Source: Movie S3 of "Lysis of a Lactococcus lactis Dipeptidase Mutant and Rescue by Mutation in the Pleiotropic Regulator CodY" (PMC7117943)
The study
The authors compare L. lactis MG1363 (wild type), a mutant lacking the dipeptidase gene pepV, and an isolate obtained by repeatedly passaging that mutant in high-glycine medium. The isolate also carries a point mutation in the regulator gene codY (R218C). Glycine at high concentration weakens the bacterial cell wall.

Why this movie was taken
Movies S1 to S3 follow the three strains on a thin slab of SMGG agar (M17 with glucose, 1.5% glycine and 0.5 M sucrose) at 30°C. By file order this should be the passaged isolate (pepV deletion plus CodY R218C), but no label confirms it; the wild type or the pepV mutant cannot be excluded. One panel, phase contrast, 100x objective, no fluorescent marker. Images were taken every 10 min, for up to 11 days in the study; the exact length of this movie is not stated. Many file frames are duplicates. No clock or scale bar is visible in the frames supplied.

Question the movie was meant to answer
How do the number, shape, separation and appearance of these cells change over time on high-glycine medium?

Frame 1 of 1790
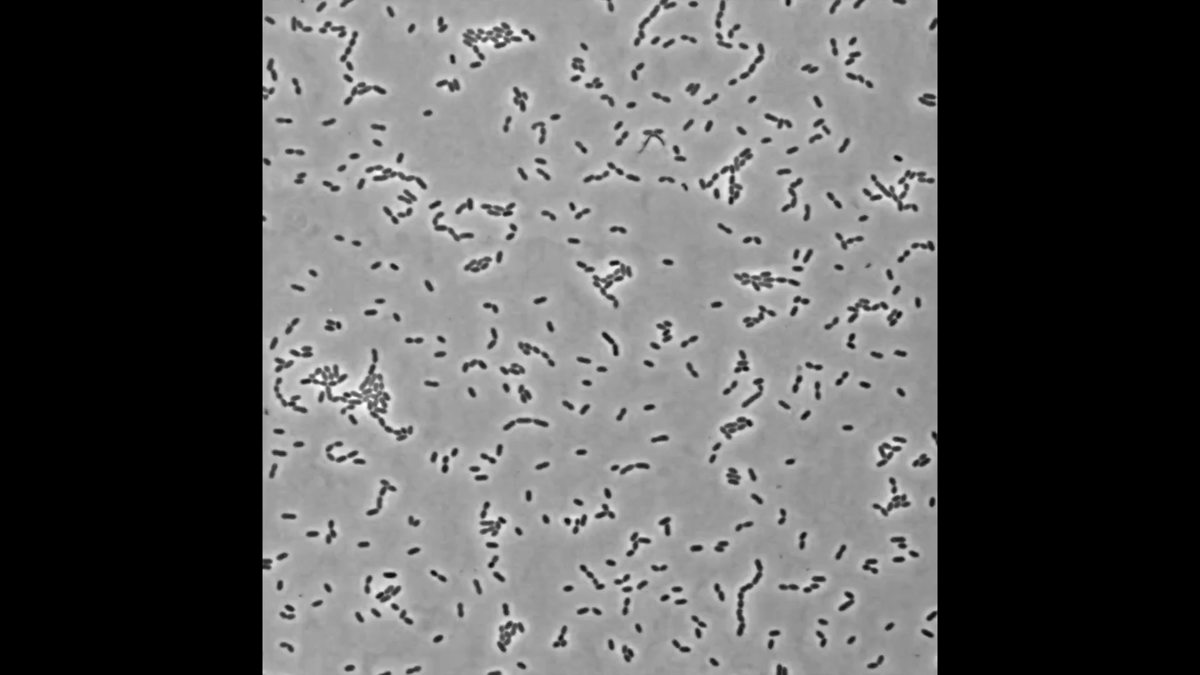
These are *Lactococcus lactis* cells, ovoid Gram-positive bacteria that lengthen slightly, build a septum across midcell, then split it with hydrolases to release two daughters. Slow splitting leaves pairs or chains. Their shape and resistance to turgor depend on peptidoglycan, whose strands are joined through short peptides containing alanine. In bacteria generally, excess glycine can replace alanine in these peptides, giving precursors that cross-link poorly. PepV, by cutting dipeptides, probably affects the amino acid pool that competes with glycine; CodY normally represses nitrogen-supply genes when branched-chain amino acids are plentiful, so R218C may alter that supply. This is probably the passaged isolate, but the movie itself cannot confirm it. The experiment asks whether the cells keep growing, dividing and separating at 1.5% glycine, while 0.5 M sucrose lowers the osmotic stress on a weakened wall.

At the start the walls are holding: nearly all cells are compact, smooth and evenly phase-dark, as expected of dense, intact cytoplasm, with no obvious swelling or ghosts. Many are single or constricted pairs, so separation works, but chains and small clusters persist, probably carried over from the preculture. A few longer rods suggest locally delayed septation. One frame cannot show whether any are growing.

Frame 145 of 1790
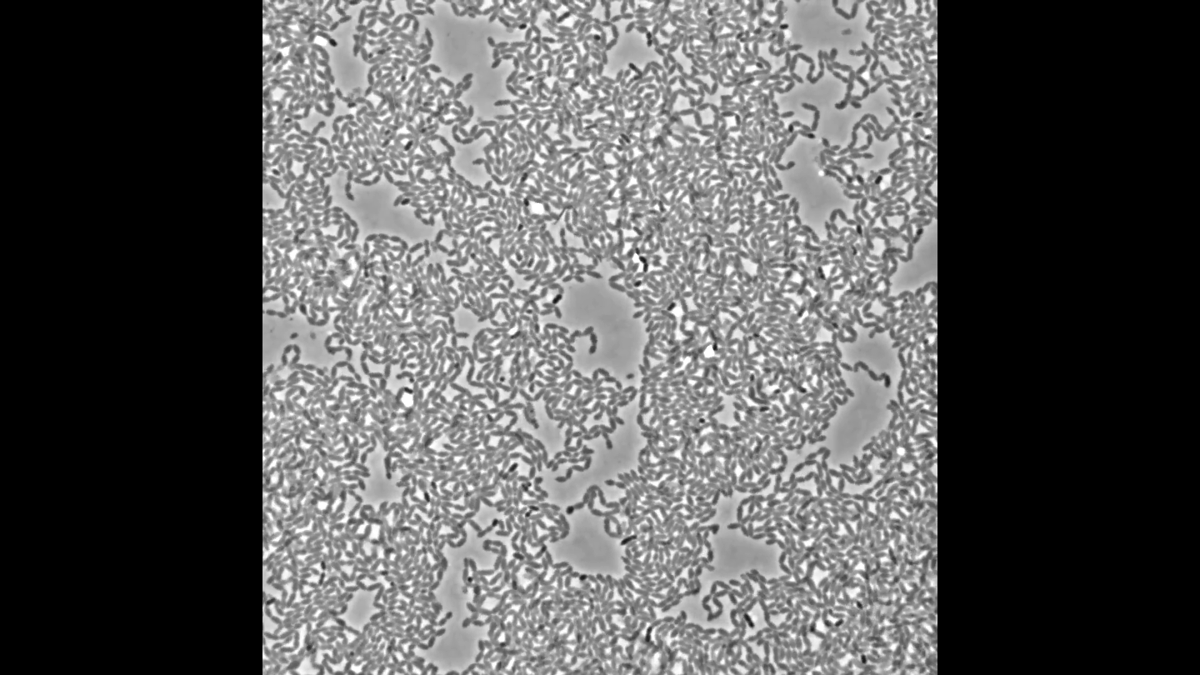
Most founders have resumed growth, and their descendants have built a nearly confluent monolayer, leaving only about 5% of the field as bare agar, so wall synthesis is keeping pace with expansion despite 1.5% glycine. Scattered microcolonies enlarge, then merge, while cells remain ovoid to short-rod-shaped without widespread ballooning or mass lysis; bright gaps between crowded cells are largely phase halo, not ghosts.

Septation evidently continues, but daughter separation lags: single cells and pairs have become bent, folded chains. Linked cells elongating within the thin layer probably buckle at their junctions. Slow septal hydrolysis could explain this, as could altered peptidoglycan, but immobilisation on agar also keeps sisters together.

Within the first few tens of frames most cells lose phase density and divide, probably because they rehydrate after sucrose-driven water loss. A minority stay very dark without multiplying, so the initial darkness did not mark healthy growth, as I had implied. These cells are not simply dormant: one long dark rod fades around frames 80 to 97 without dividing and is a faint, speckled remnant by 145, as expected if its envelope failed and its contents leaked. Paling alone is therefore no proof of growth. Duplicate frames prevent a reliable doubling time.

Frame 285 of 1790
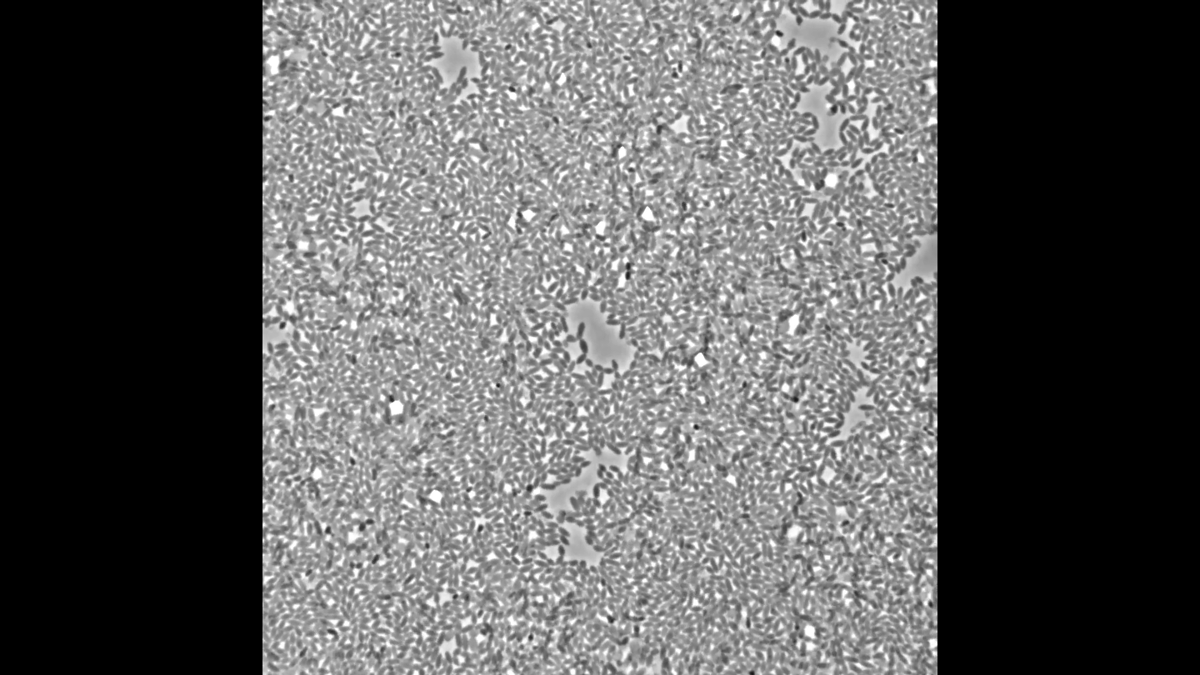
The population keeps growing but slows, while daughter separation catches up. The monolayer closes most of its remaining gaps, quickly at first and then only slightly, although several cell-free patches persist. Lack of space alone therefore cannot explain the slowdown; nutrient depletion and lactic acid accumulation are likely contributors. Darker, blurred patches in the crowded sheet suggest some cells are being pushed over one another.

The folded chains increasingly resolve into separate, spindle-shaped cells with tapered ends, clearest around the gaps, where some arcs still preserve the old chain order. Septal splitting was thus delayed rather than blocked, and immobilisation alone does not explain the earlier linkage. In L. lactis, the hydrolase AcmA is known to separate daughters (PMC3738550); probably such cleavage now outpaces new septation, though crowding may also snap weakened junctions.

Most cells stay intact without widespread ballooning, so their walls still hold. The very dark minority thins out early in the interval rather than multiplying. One dark cell at the margin of a lower gap pales and softens in outline, which suggests leakage from a dying cell; others stay dark to the end, consistent with dormancy or death.

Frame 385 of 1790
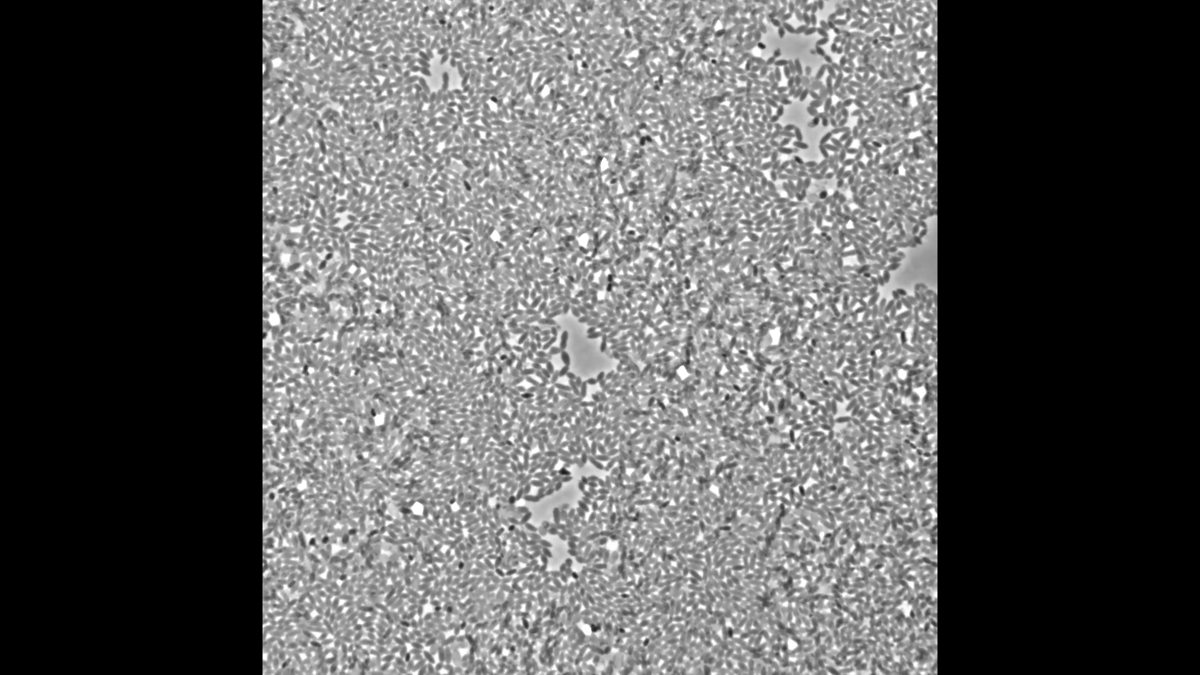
The population is still adding biomass, but only slowly, as expected when a crowded culture approaches stationary phase. Cells edge into the remaining openings: one small gap nearly closes and others narrow slightly. The apparently larger gap at the field's edge mainly reflects drift, not cell loss. Because open agar remains, nutrient depletion or acid probably limits growth as well as crowding, though the movie measures neither.

Most cells stay intact, tapered and of similar size, so residual wall synthesis and turgor remain balanced, without visible ballooning or mass lysis. Curved files of cells still line the upper gaps, showing that separation leaves sisters in place when little pushes them apart.

A few individual cells become very dark during this interval, including one beside a gap and a small group within the sheet. The dark class is therefore not made up only of persistent founders, as I suggested. These cells may be shrinking or dying with dense cytoplasm, but cells tipped upright by crowding would also look darker.

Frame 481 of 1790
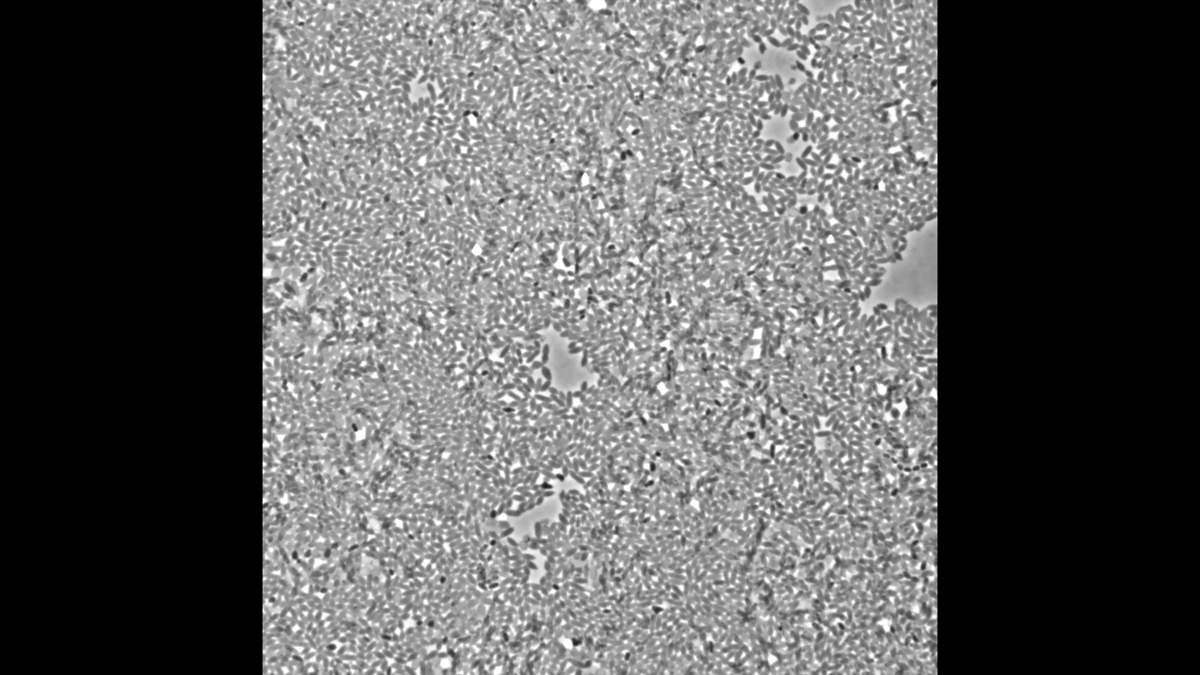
The population is close to stationary: growth is slow, and crowded cells mostly rearrange. Cells around the larger openings push inward a little, narrowing the upper-left gap and the lowest one, while the central gap barely changes.

Small bright spaces also open or lengthen gradually within the sheet: one enlarges near the centre, another stretches with a cell spanning it, and a third appears beside the upper-right gap. Since some spaces widen while others close, cells are probably sliding past one another or losing a little volume. Lysis of single cells is possible too, but I cannot follow any cell through it. One faint, cell-sized body appears in an upper-right gap and could be a ghost or a cell out of focus.

Most cells stay tapered and intact, so there is still no widespread wall failure. Scattered dark cells, including a rounded one near that gap and a beaded file of small cells farther down, persist without visible multiplication, which fits inactivity but does not prove death.

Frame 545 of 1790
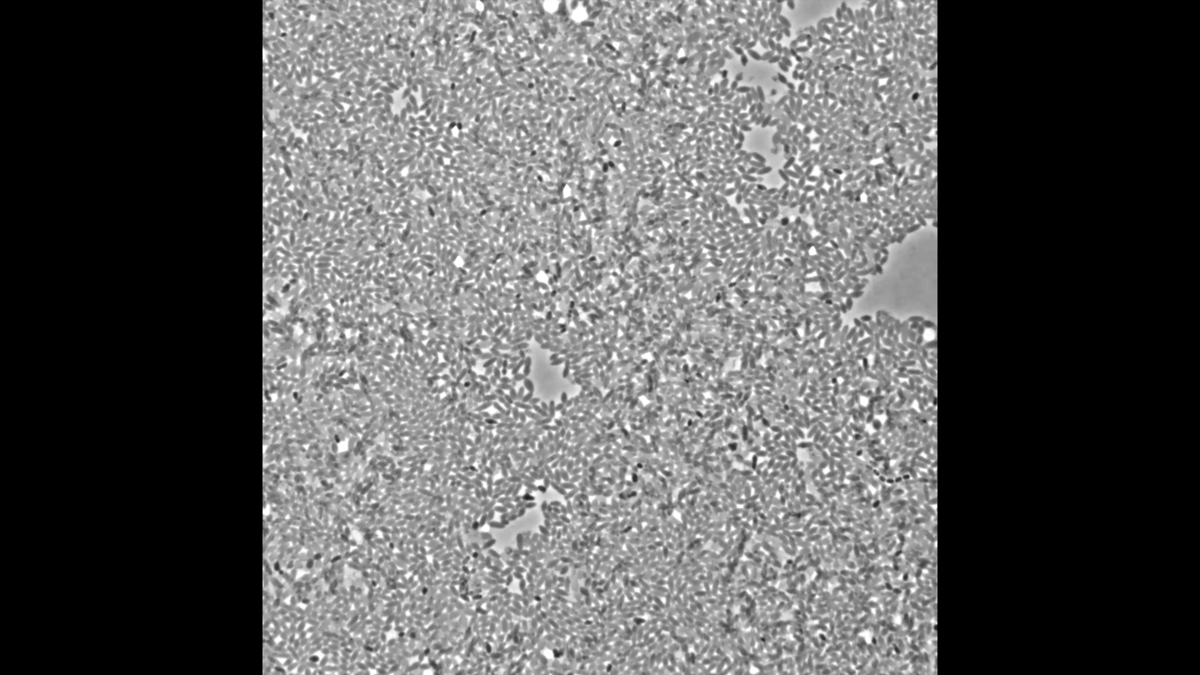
The population remains near stationary phase, with just enough residual growth or cell rearrangement to close small openings. Cells around the lowest gap move inward in steps until it shrinks to a small bright space, while the central gap barely changes. Such uneven filling suggests local pushing rather than renewed growth throughout the sheet.

One cell can be followed as it fails. At the margin of the lower of the two upper-right gaps, a very dark cell loses its phase density between about frames 499 and 523, leaving only faint grey remains. Its dense cytoplasm has probably leaked out, so this is likely a single-cell lysis. The pale, rounded body already lying in that gap drifts a short way and then becomes lost against its neighbours, consistent with a ghost.

An abrupt event also interrupts the slow motion: the space near the centre that held a long dark rod collapses early, the rod is no longer recognisable, and a more compact opening appears beside short dark cells. The rod may have tipped, broken at a septum or lysed; released crowding pressure could then shift its neighbours.

Most cells stay tapered and intact, so lysis is isolated, and the beaded dark file persists without visible multiplication.

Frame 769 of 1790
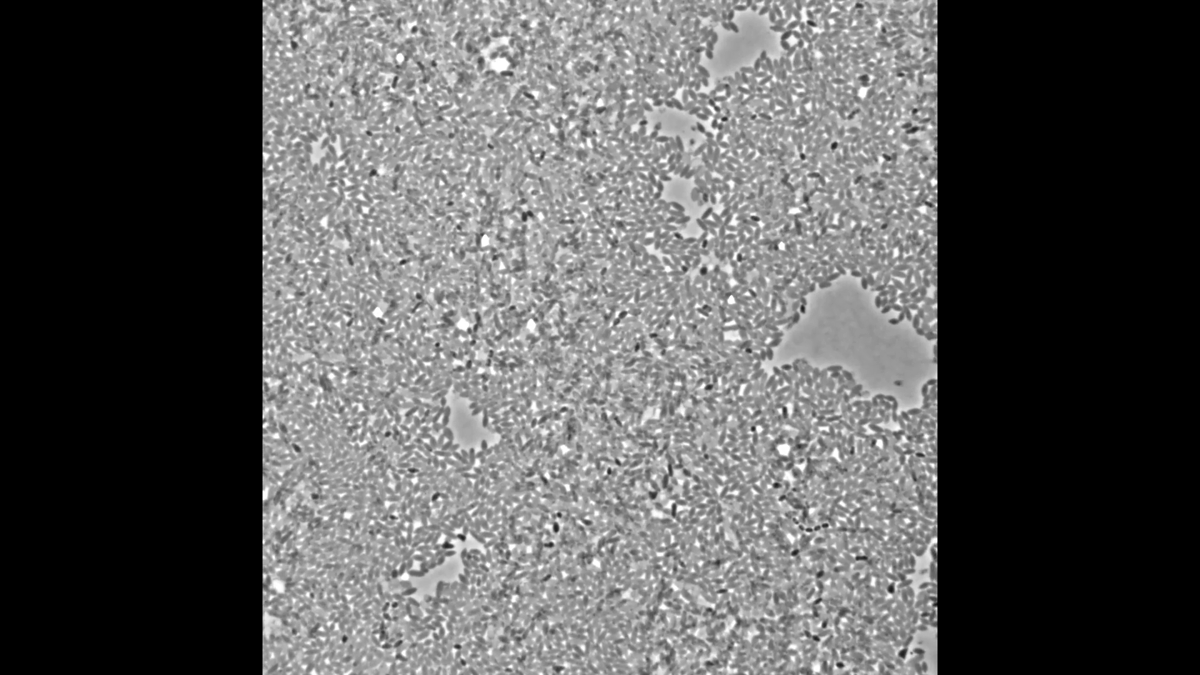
The population is now effectively stationary. Cells bordering the central, lower and upper-left openings keep almost the same arrangement, so the slow inward pushing seen earlier has nearly stopped. The larger bare area comes into view through stage drift, not cell loss. With so much open agar left, lack of space cannot be what halts growth. Nutrient exhaustion or acid remains the likelier limit, though neither is measured.

Small, discrete changes continue within the quiet sheet. A bright space opens early near the centre and then persists, whereas a rounded bright spot at the lower margin of the large bare area lasts most of the interval, then vanishes late. Local slippage, or lysis of a single cell followed by neighbours moving in, could explain either.

Beside the upper-right gap where a dark cell lost its contents, a grey neighbour becomes rounder and broader than the tapered cells around it and then stays there as a smooth, pale oval. It is probably a cell whose weakened wall gave way locally, or a ghost. Such bodies are rare: most cells remain tapered and intact, so their walls hold even as growth stops. The beaded dark file also persists, which argues against rapid autolysis there but says nothing about viability.

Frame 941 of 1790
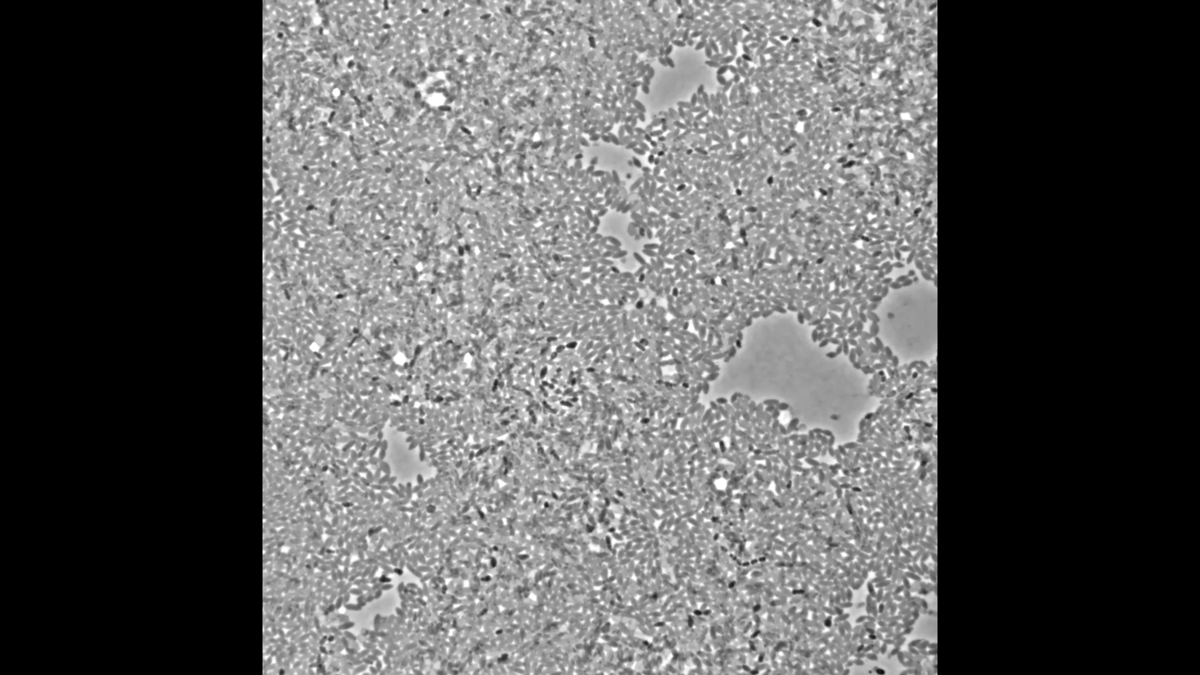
The population stays stationary, but one neighbourhood inside the sheet is changing state. Midway between the central opening and the large bare area, a few cells turn very dark. More follow step by step, first as a broken ring, then across its interior, until a compact patch of small dark cells stands apart with widened bright spaces between them. Many lie flat, so tipping upright, which I suggested earlier, cannot explain them all.

Probably these cells are losing water and volume as their membranes or energy supply fail, which concentrates their contents. Spread among neighbours suggests a shared local stress or common descent. Renewed growth in a second layer, or buckling that lifts the patch, could also produce the ring, and phase contrast cannot test viability.

Elsewhere the openings keep their outlines, and the new bare area enters by drift. A bright pocket appears midway at the large area's lower margin, near where one vanished, so it probably reflects local slippage or fluid rather than lysis. Most cells remain intact.

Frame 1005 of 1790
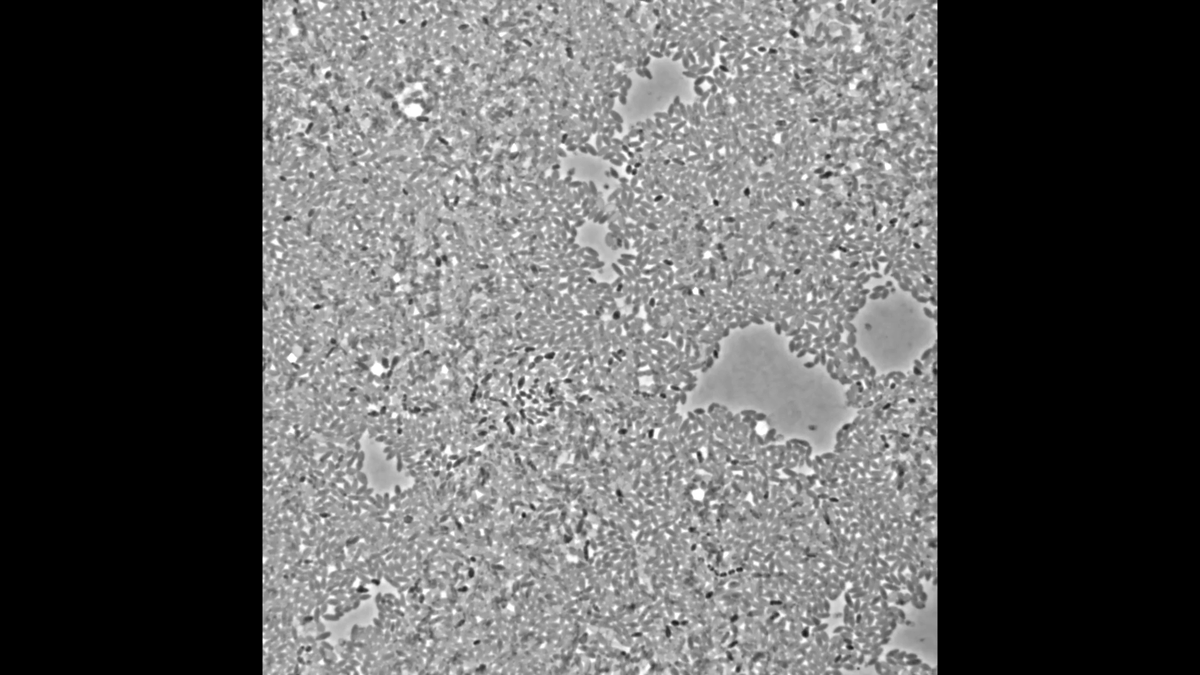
The stationary population holds its arrangement, while the dark, shrunken state keeps gaining ground locally. In the original patch, cells along the pale upper part of the old ring darken a few at a time and small, dense cells pack more of the interior. A second focus takes shape beside the central opening, where flat, crowded cells narrow, darken and become separated by bright spaces. Together the two foci cover roughly half as much area again as at the start of the interval, with pale cells still lying between them.

A medium-wide limit such as starvation or acid would not by itself explain two such sharp localities. Two separate starts also fit common descent less well than local stress with slow loss of water and volume, although two susceptible lineages remain possible. Because I cannot trace every dark cell to a pale one, a regrowing or buckling second layer is not excluded.

The bordering cells keep the openings' outlines nearly fixed, and the rounded bare area enters fully through drift. The bright pocket at the large area's margin persists, while a smaller pocket between the two foci and the upper sheet narrows, probably by slippage. I see no new ballooning or lysis, so most walls still hold.

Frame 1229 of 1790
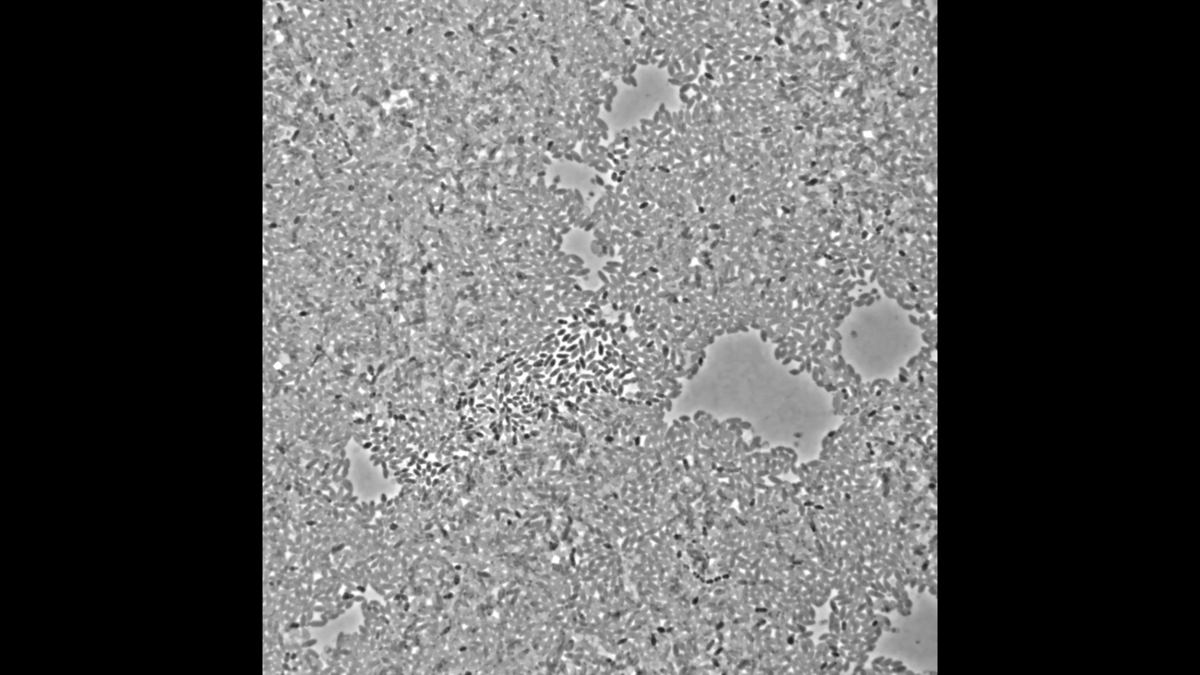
The dark, shrunken state now spreads through neighbouring cells, while the rest of the population stays stationary; the converted area nearly triples. From the original patch it advances toward the two small upper openings, which drift has brought to mid-field: scattered cells darken first, then those between them follow, mostly in the second half of the interval, making a continuous band. The second focus also expands beside the former central opening, now at the lower left. The spread behaves as a front, but a local and patchy one.

Converted cells look narrower, with bright spaces between them, yet largely keep their neighbours' alignment and lie flat. That favours conversion in place over a regrowing layer. Probably they lose water and volume as energy supply or membranes fail, with a diffusible stress, local drying or altered fluid under the sheet recruiting neighbours. Changed fluid alone could also raise phase contrast without killing cells.

Several bright pockets disappear, including the one at the large bare area's margin, so fluid or gas is plausible there. I see no new ballooning or mass lysis, so walls retain cell shape even within the band.

